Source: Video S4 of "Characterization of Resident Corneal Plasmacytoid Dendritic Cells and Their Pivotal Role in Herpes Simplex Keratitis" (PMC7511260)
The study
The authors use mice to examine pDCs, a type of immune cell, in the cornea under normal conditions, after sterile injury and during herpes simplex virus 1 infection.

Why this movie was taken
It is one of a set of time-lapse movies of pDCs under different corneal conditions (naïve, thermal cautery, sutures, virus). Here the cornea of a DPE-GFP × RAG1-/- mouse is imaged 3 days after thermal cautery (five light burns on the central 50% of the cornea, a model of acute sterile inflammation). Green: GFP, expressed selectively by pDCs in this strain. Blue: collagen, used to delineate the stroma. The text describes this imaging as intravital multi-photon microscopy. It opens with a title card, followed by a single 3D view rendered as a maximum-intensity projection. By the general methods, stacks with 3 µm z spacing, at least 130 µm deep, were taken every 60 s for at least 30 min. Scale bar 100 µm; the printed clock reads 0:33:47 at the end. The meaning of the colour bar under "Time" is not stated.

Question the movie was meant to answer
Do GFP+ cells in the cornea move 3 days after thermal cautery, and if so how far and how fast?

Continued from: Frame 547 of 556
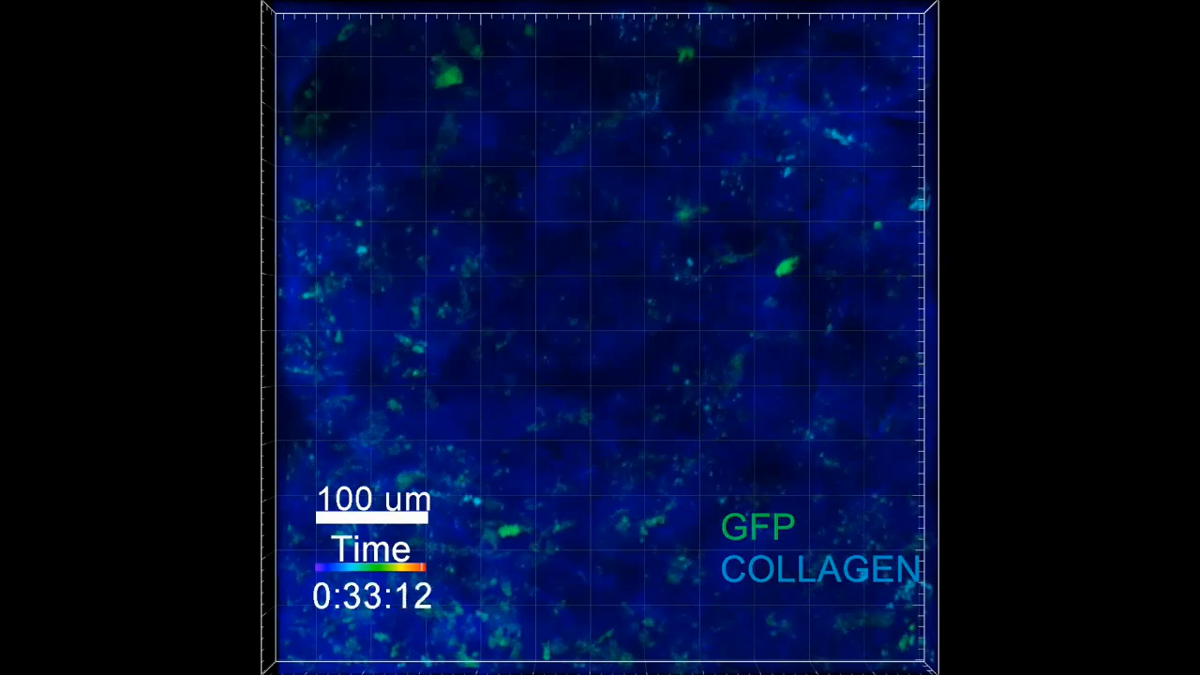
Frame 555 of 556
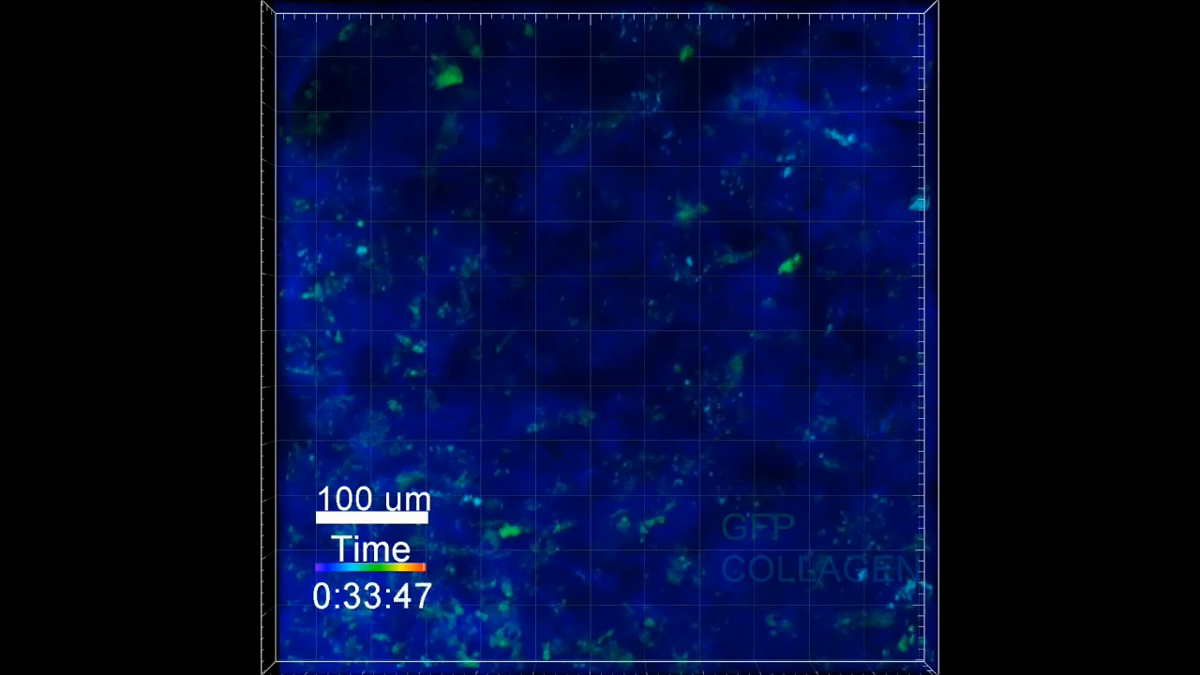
The pDCs are still active at the last time point, 35 s later. The compact pDC advances about 3-4 µm along its existing heading, and its smooth outline becomes notched, as if it were again extending a front while its rear follows. One step this small is too little for a reliable speed. The pDC low in the field stays put, in one of its usual pauses. The forked GFP+ outline near the top narrows to a more upright body, so the two merged cells may be lying over each other more closely, or one prong has retracted or dimmed; a lasting contact is still unproven.

Over nearly 34 min, then, a few GFP+ cells crawled in bouts, typically at 2-6 µm/min and faster in brief runs, while others stayed anchored or faded with depth. This probably reflects local searching in inflamed stroma without mature T or B cells. Whether injury caused it needs comparison with naïve cornea.

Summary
The injured cornea contains scattered GFP+ pDCs in or over collagen-rich stroma, three days after sterile burns and without mature T or B cells. From 0:00 to about 3:00, the compact pDCs mostly reshape in place. After that, two clearly crawl in bouts. The cell beside the long profiles drifts away, reverses after 9:19, slides beneath the branches by 20:23, pauses, and leaves after about 26:13. The pDC low in the field shuttles along one line, reversing at about 8:10, 13:30, 20:30 and 26:13. A small upper cell enters by about 21:00, crawls inward, and closes on its neighbour between 29:42 and 33:12.

Each cell turns and rests on its own schedule while nearby patches shift only a few micrometres, so these movements are not shared drift. Actin protrusion and rear contraction probably drive them, though neither was labelled. The long profiles stay anchored and fade late, probably with depth, since other patches stay bright. Such stop-and-go behaviour would let a few sentinels sample inflamed tissue, but no sampling was seen.

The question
Yes, some GFP+ cells move. The compact cell travels roughly 80 µm in about 34 min (near 2.4 µm/min) and ends about 40 µm from its start. The low cell covers roughly 120 µm (near 3.5 µm/min) but finishes within about 10 µm of its start. Bouts typically run at 2-8 µm/min, reaching about 9-10 in the small upper cell. These values bracket the authors' reported median of 3.2 µm/min after cautery, and are slower than pDCs in uninfected bone marrow, about 7 µm/min (PMC9648966).

In the authors' naïve-cornea movie, the clearest pDCs stay at their sites, with paths of roughly 15-26 µm, about what unmoving patches give here from tracking noise. They still reshape, and one extends a process. That fits more crawling after cautery, but one movie of each cannot prove that the injury caused it. Frames 241-555 show motility clearly, yet for few cells, flattened in projection and affected by depth shifts, so they give no population speed.

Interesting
1. The low pDC shuttles back and forth over 20-30 µm along one line, gaining almost no ground, whereas the compact cell also keeps near one line but ends displaced. A collagen lamella, nerve or small vessel could act as a two-way track, or the difference may be chance between two cells. Confidence is high for the reversals and low for a track. Drift-corrected 3D tracks of many cells, overlaid on collagen, nerve and CD31 signal, would test it.

2. The compact pDC rounds up before turning or setting off (around 15:00 and 26:00), then grows lobes. It may dismantle one front and let new ones compete. Confidence is low: this is one cell, it also rounds near 12:00 without turning, and rounding could be a change of orientation. Faster imaging with an F-actin reporter, with and without Arp2/3 or myosin inhibition, would test it.

3. Long, branched GFP+ profiles stay anchored while compact cells crawl nearby. They could be settled pDCs with processes, several cells aligned along a nerve, vessel or lamella, or overlap. Confidence is high for the anchoring until they fade, and low for identity. Staining for pDC markers, nerves and CD31, with 3D reconstruction, would separate these.

